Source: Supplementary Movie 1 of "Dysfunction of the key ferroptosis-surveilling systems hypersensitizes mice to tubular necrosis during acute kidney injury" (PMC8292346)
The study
The authors use mutant mice, kidney cell cultures, freshly isolated kidney tubules and small-molecule inhibitors to test whether ferroptosis, an iron-dependent form of regulated cell death, contributes to acute kidney injury.

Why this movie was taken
It looks at how cell death is arranged in space and time in cultured kidney cells. Primary murine renal tubular cells, grown out from isolated tubules and passaged once, were treated with 1.13 µM RSL3, a type 2 ferroptosis inducer. The medium contains 50 nM SYTOX Green (green), a nucleic acid stain that enters cells whose plasma membrane has become permeable; the authors read this as necrosis. Grey is transmitted light. Single panel, widefield microscope, 2.5×/0.12 objective, 37 °C, 5% CO2. The printed clock runs from 00:20 to 12:20, most likely hours:minutes (about 2 min per frame over 361 frames), though the unit is not stated. Whether clock zero is the moment of RSL3 addition is also not stated. No scale bar.

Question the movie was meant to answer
Do the cells become SYTOX Green positive during RSL3 treatment, and if so when, where, and with what pattern across the cell patch?

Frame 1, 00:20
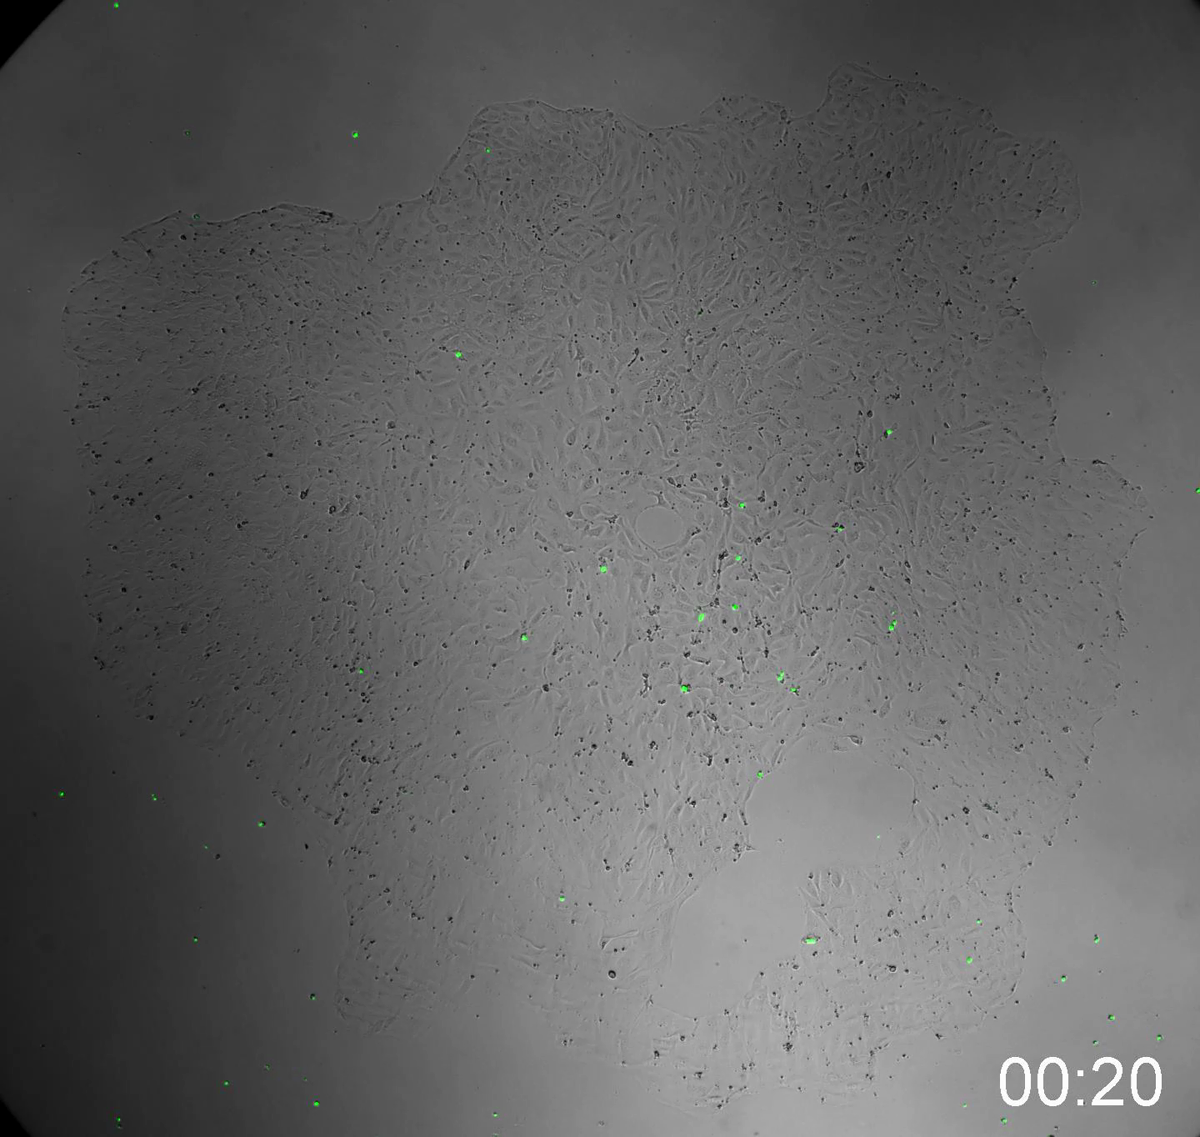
The system is an island of primary mouse renal tubular cells, flattened and packed edge to edge into one continuous epithelial sheet with a lobed free margin and a few cell-free gaps. Tubular cells have a membrane rich in oxidisable phospholipids and an iron-dependent chemistry that constantly threatens to peroxidise them. From other work, the selenoenzyme GPX4 uses glutathione to reduce these lipid peroxides, and RSL3 disables GPX4, so peroxides can build up until the plasma membrane fails. SYTOX Green reports only that last step, when it enters a permeable cell and binds nucleic acid. The experiment asks when cells reach that point, and whether they do so independently or in step with their neighbours.

At 00:20 the sheet is essentially intact: nearly all cells exclude SYTOX and remain spread, with elongated to polygonal outlines and a continuous margin. The few positive spots are isolated, loosely more frequent in the central region, and several lie on bare substrate beyond the sheet, so they are probably cells or remnants that died during isolation and passage rather than a response to RSL3. The many dark, compact bodies on the sheet are mostly SYTOX-negative, probably debris or rounded cells. Dye exclusion shows that membranes still hold; it cannot show whether lipid peroxidation has already begun.

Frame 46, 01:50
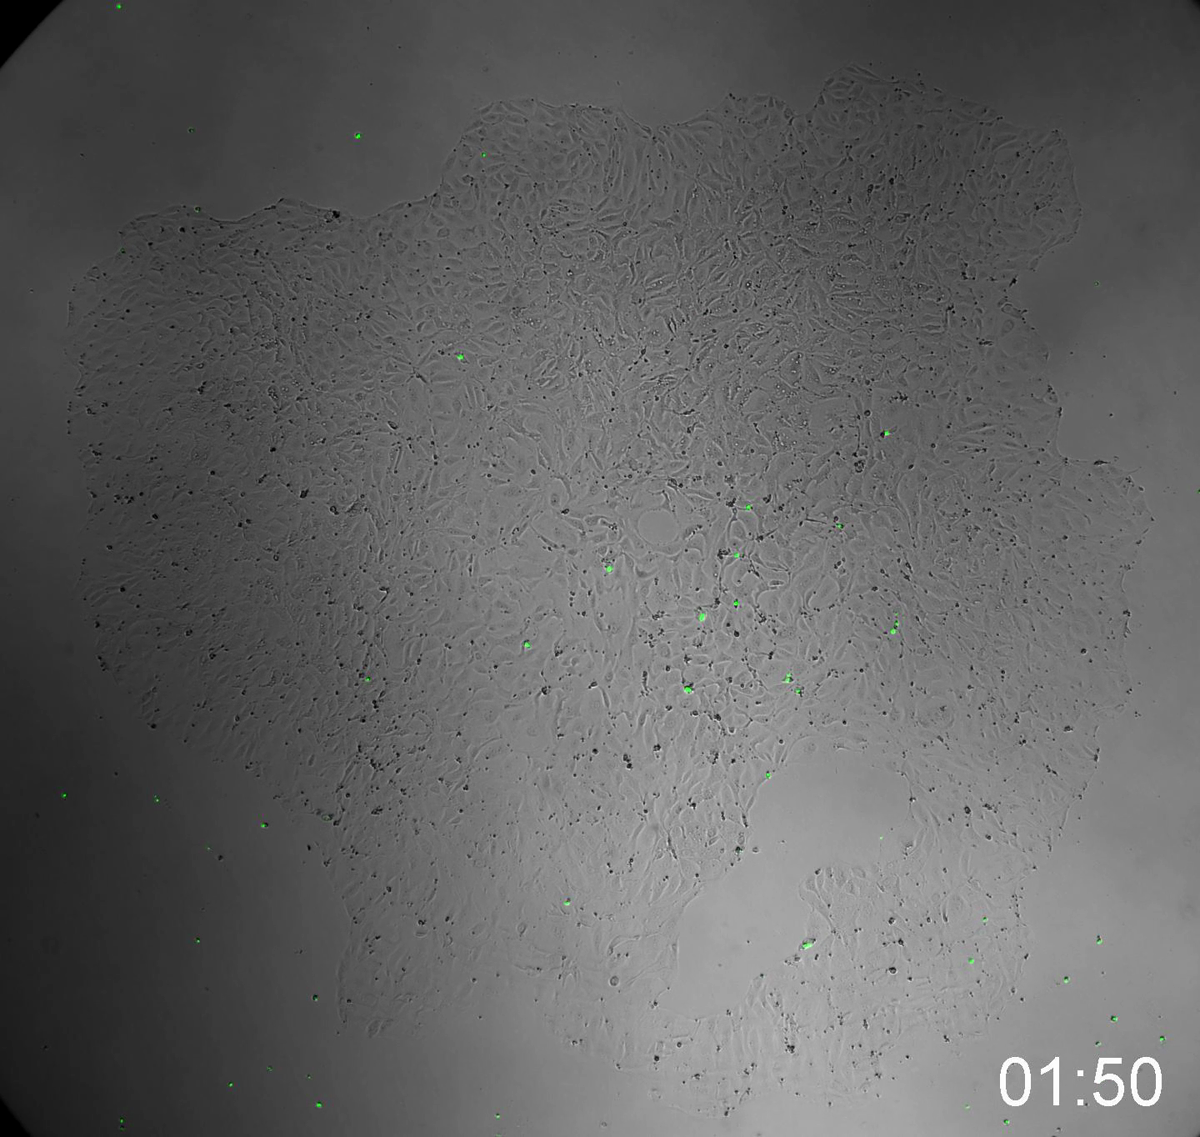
The tubular cells are still holding their plasma membranes closed: over these 90 clock minutes no new SYTOX-positive group appears, and essentially the same scattered spots persist in and around the sheet. That stability supports reading them as cells or remnants already dead at the start. The sheet also keeps its lobed margin and gaps, so the cells remain attached and spread.

The living cells may nevertheless be changing. Through the upper and central sheet, cell outlines gradually become more distinct, and some areas look grainier, with small refractile points. This could reflect early stress, such as slight thickening, partial retraction or vacuole formation, but a slow focus drift would also sharpen unlabelled outlines, so it is only a hint.

If RSL3 is already present, this is a lag before rupture. Lipid peroxides are probably accumulating while remaining antioxidants and membrane repair hold them below the lethal level, though SYTOX cannot show that chemistry.

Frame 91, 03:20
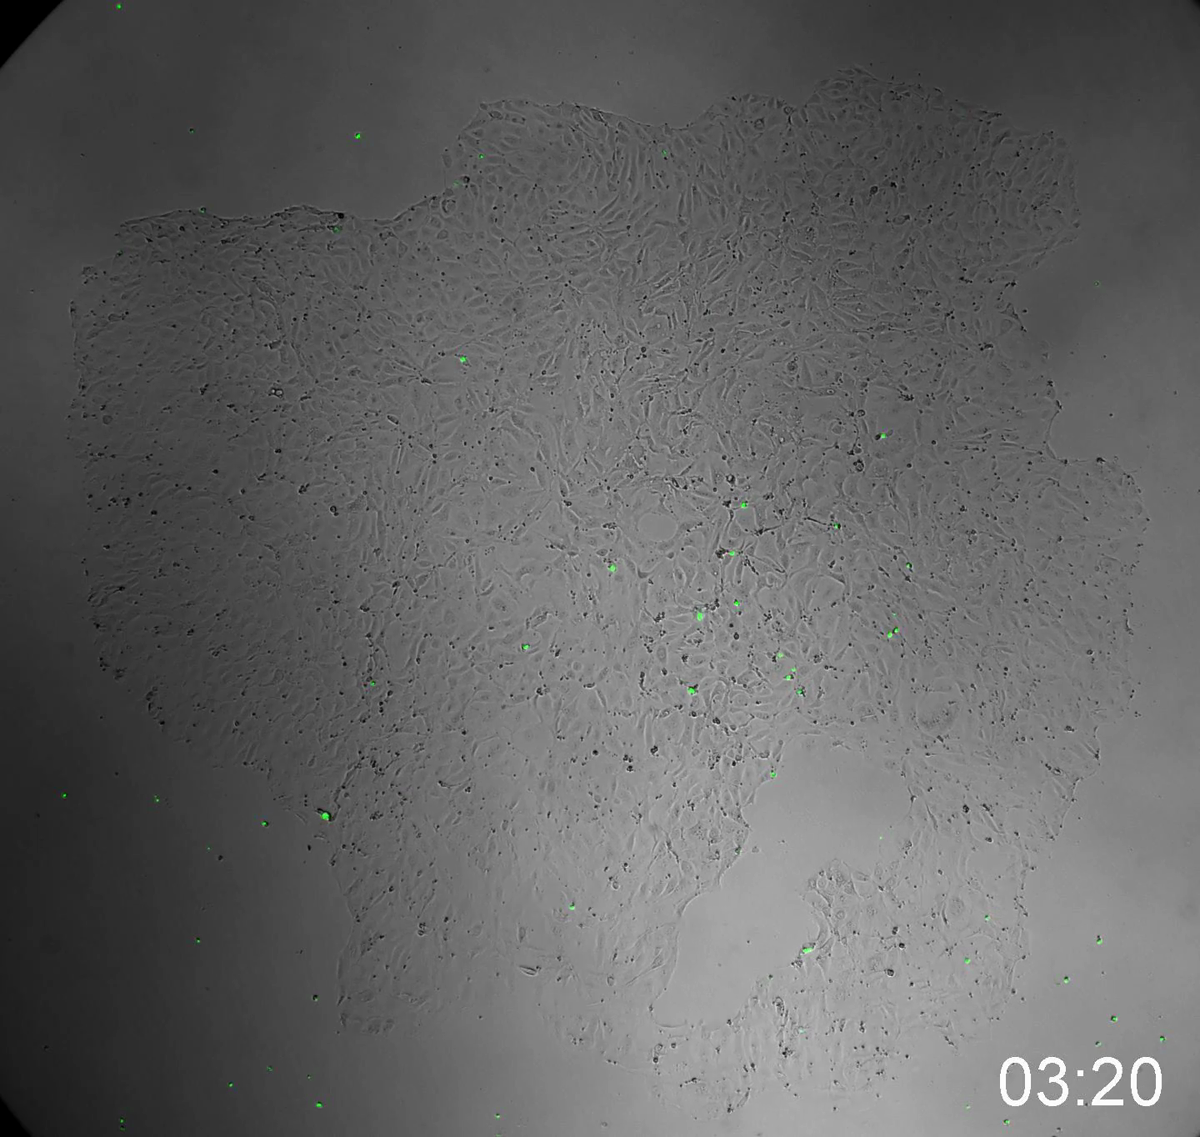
A few scattered cells now lose membrane integrity, while nearly all the epithelium still excludes SYTOX. The clearest lies at the sheet's lower-left margin: it holds a trace of dye at the start of this interval, is plainly positive by about 02:00 and brightens further after that. Another appears by 02:50 among the older positives in the central region, and a few fainter spots turn up along the upper edge and elsewhere. None has recruited its neighbours by 03:20, so these look like independent deaths, either early RSL3-sensitive cells or background loss from culture; the movie cannot yet separate the two.

The living sheet changes more at its borders. The upper-left margin becomes straighter and the edge along the large gap smoother and more sharply outlined, as if marginal cells were withdrawing thin protrusions and pulling their edge taut, probably through actomyosin tension. This could be early stress or ordinary edge remodelling, and focus may contribute. The graininess noted earlier in the upper sheet is now less evident, which weakens it as a sign of progressive injury.

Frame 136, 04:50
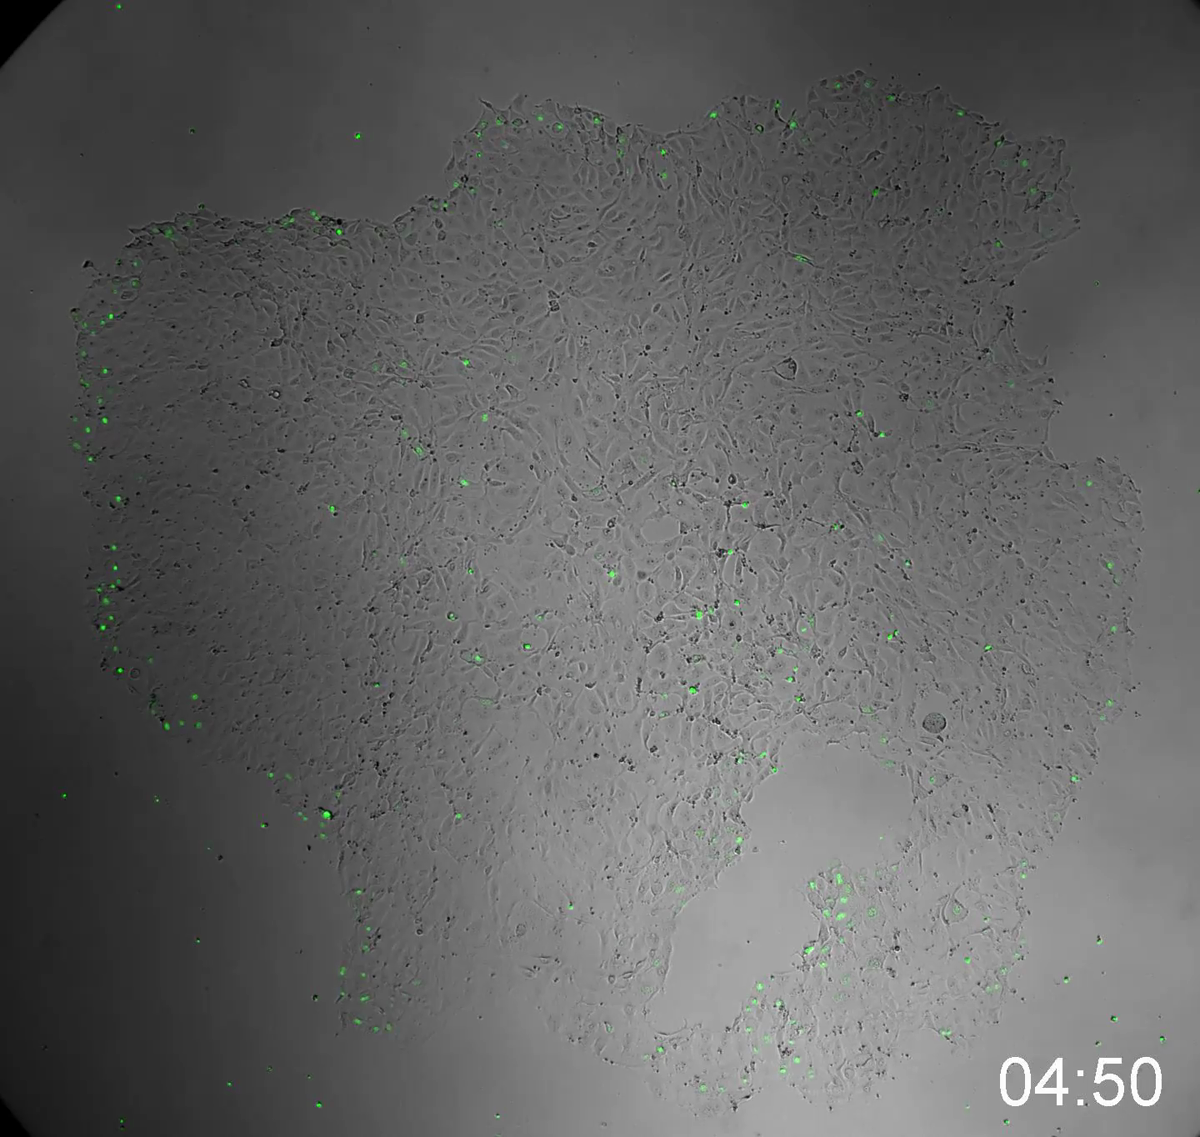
The tubular epithelium has entered a wave of membrane rupture that begins at its free borders. SYTOX-positive cells appear from about 03:30 on the left margin, the upper edge and the tongue of tissue beside the large gap, then roughly double between 04:20 and 04:50. About four in five of the new positives lie within the outer two or three cell rows; scattered interior cells die too, but more than nine-tenths of the sheet still excludes dye.

Some cells pull in before they leak. Above and to the right of the large gap, a very broad, thin cell retracts within about 15 minutes (03:34 to 03:48) into a compact, dark, rounded body, baring the substrate it covered, yet it still excludes dye at 04:20 and holds only a trace at 04:50. Cells on the right-hand bay withdraw to pointed spurs while unstained. In RSL3-treated fibroblasts, rounding likewise precedes membrane breakdown (PMC8167089), so the earlier edge tightening now looks more like pre-lethal stress.

Several separated borders start within the same hour, so a single travelling front is unlikely; edge cells probably share a lower threshold. In liver carcinoma cells, crowding restrains YAP and gives resistance to RSL3 (PMC8717939), so cells with fewer neighbours could be more ferroptosis-prone. SYTOX alone cannot identify ferroptosis.

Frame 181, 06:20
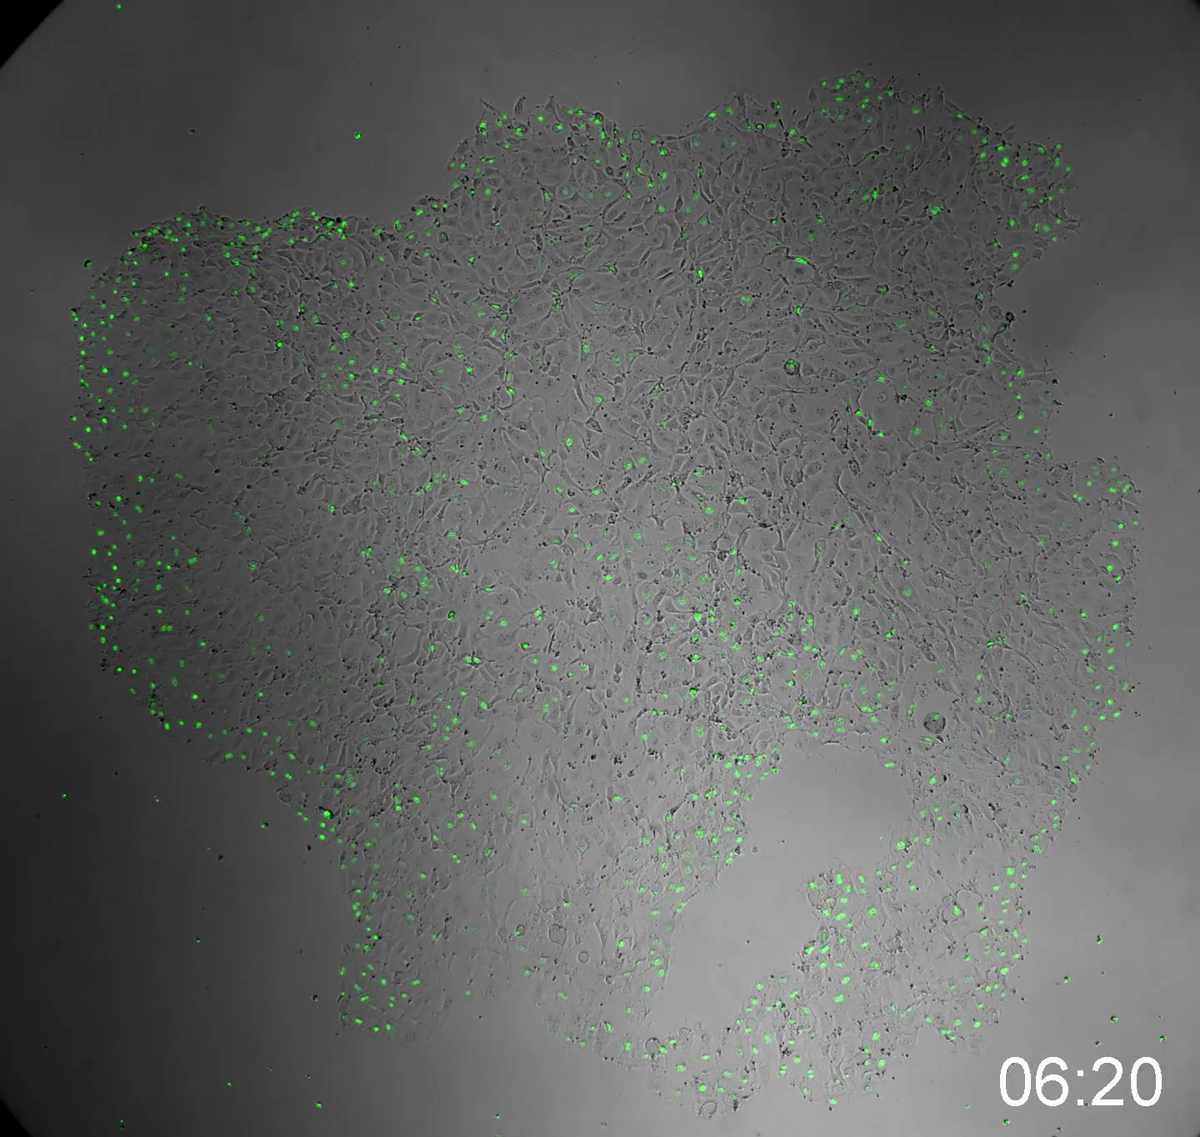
The death wave is moving from the free borders into the epithelium while separate interior groups grow. The right border, which lagged before, is now lined with SYTOX-positive cells as well, and on the left the positive rim deepens from one or two cells to several. Away from any edge, a group in the left-central sheet grows from a few positives by about 05:04 into a loose cluster, and the region above the large gap fills similarly. Much of the left lobe between its rim and that cluster still excludes dye.

New positives often appear faint and then brighten over tens of minutes, as expected if dye gradually loads nuclei through leaky membranes. Most dead cells stay in place, so the sheet keeps its outline.

Interior clusters mean that having a free edge is not the only risk. In other cultured cells, ferroptosis can pass between neighbours, and the deepening rim fits that. But RSL3 probably reaches every cell, so graded sensitivity from edge to centre could produce the same order.

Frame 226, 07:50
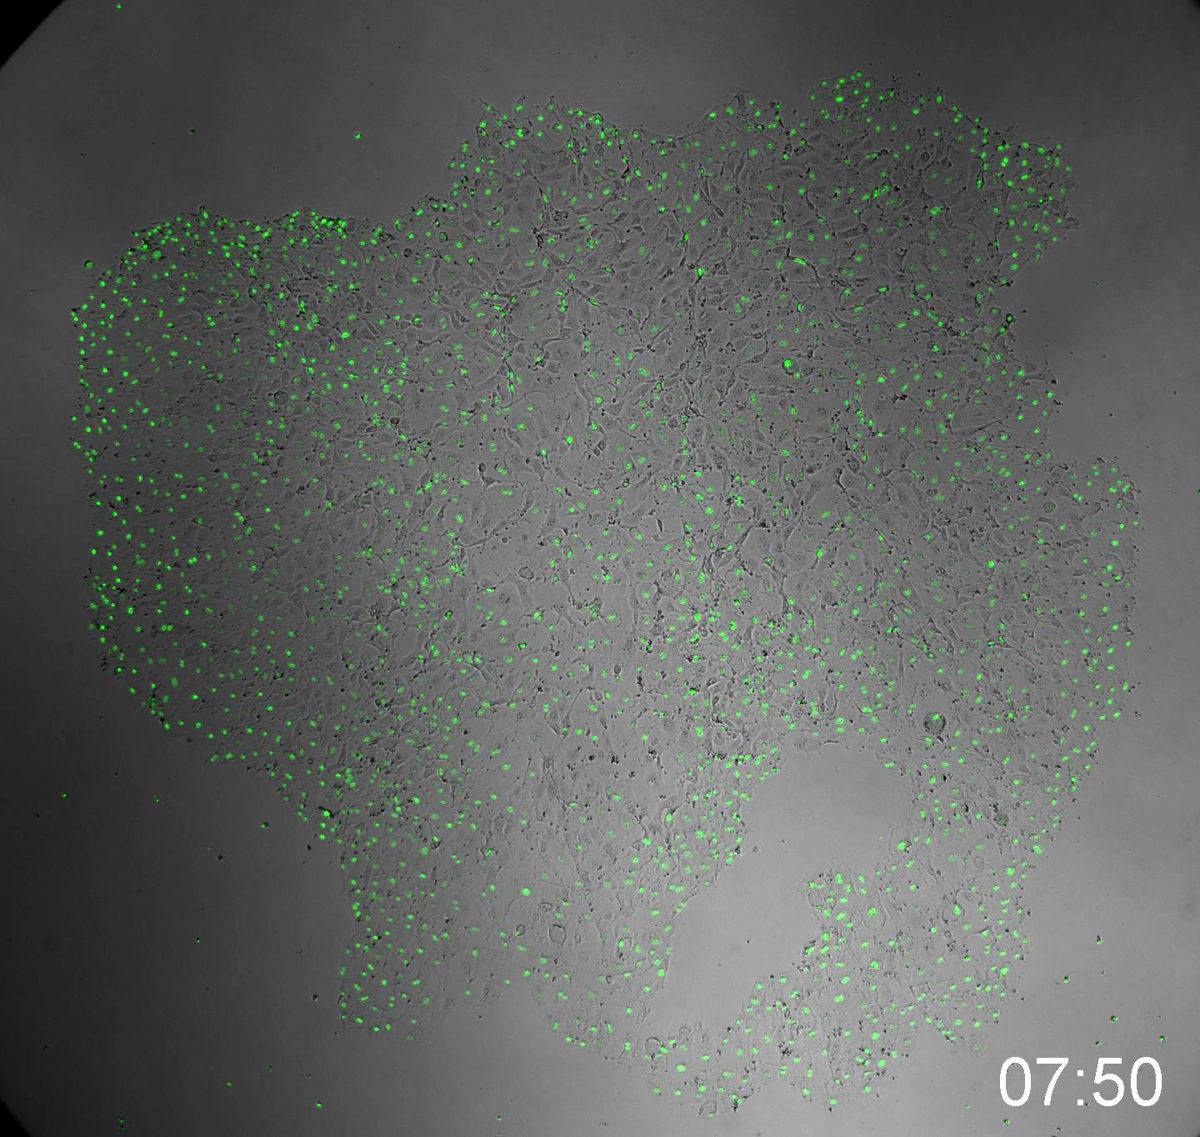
The tubular epithelium is now losing membrane integrity across most of its territory, rising from about a third to two-thirds of its nuclei, and areas that were separate are joining up. In the left lobe, the positive rim deepens inward by several cell rows while the left-central cluster expands. The cells between them, few of which were SYTOX-positive at 06:20, turn positive steadily through the interval until over half are positive, leaving a thinner middle strip by 07:50. The lower lobe and the tissue around the large gap also fill in, whereas positives remain sparser in the right-central interior and sparsest in the upper centre, where only about a quarter have leaked.

The order is inward only near the rim. The middle of the sheet, farther from any border, is already about two-thirds positive, slightly ahead of the left lobe's middle strip, so depth alone does not set a cell's time. Local spread, perhaps through lipid peroxidation passing between neighbours, could start around scattered interior cells as well as from the rim. But new positives appear ahead of the dense zones with no clean front, and staggered exhaustion of each cell's own antioxidant reserve remains possible.

The dead cells mostly keep their positions and the sheet its outline, so membrane failure is not followed promptly by detachment. Nuclei still accept dye as discrete spots, consistent with necrotic permeabilisation but not specific to ferroptosis.

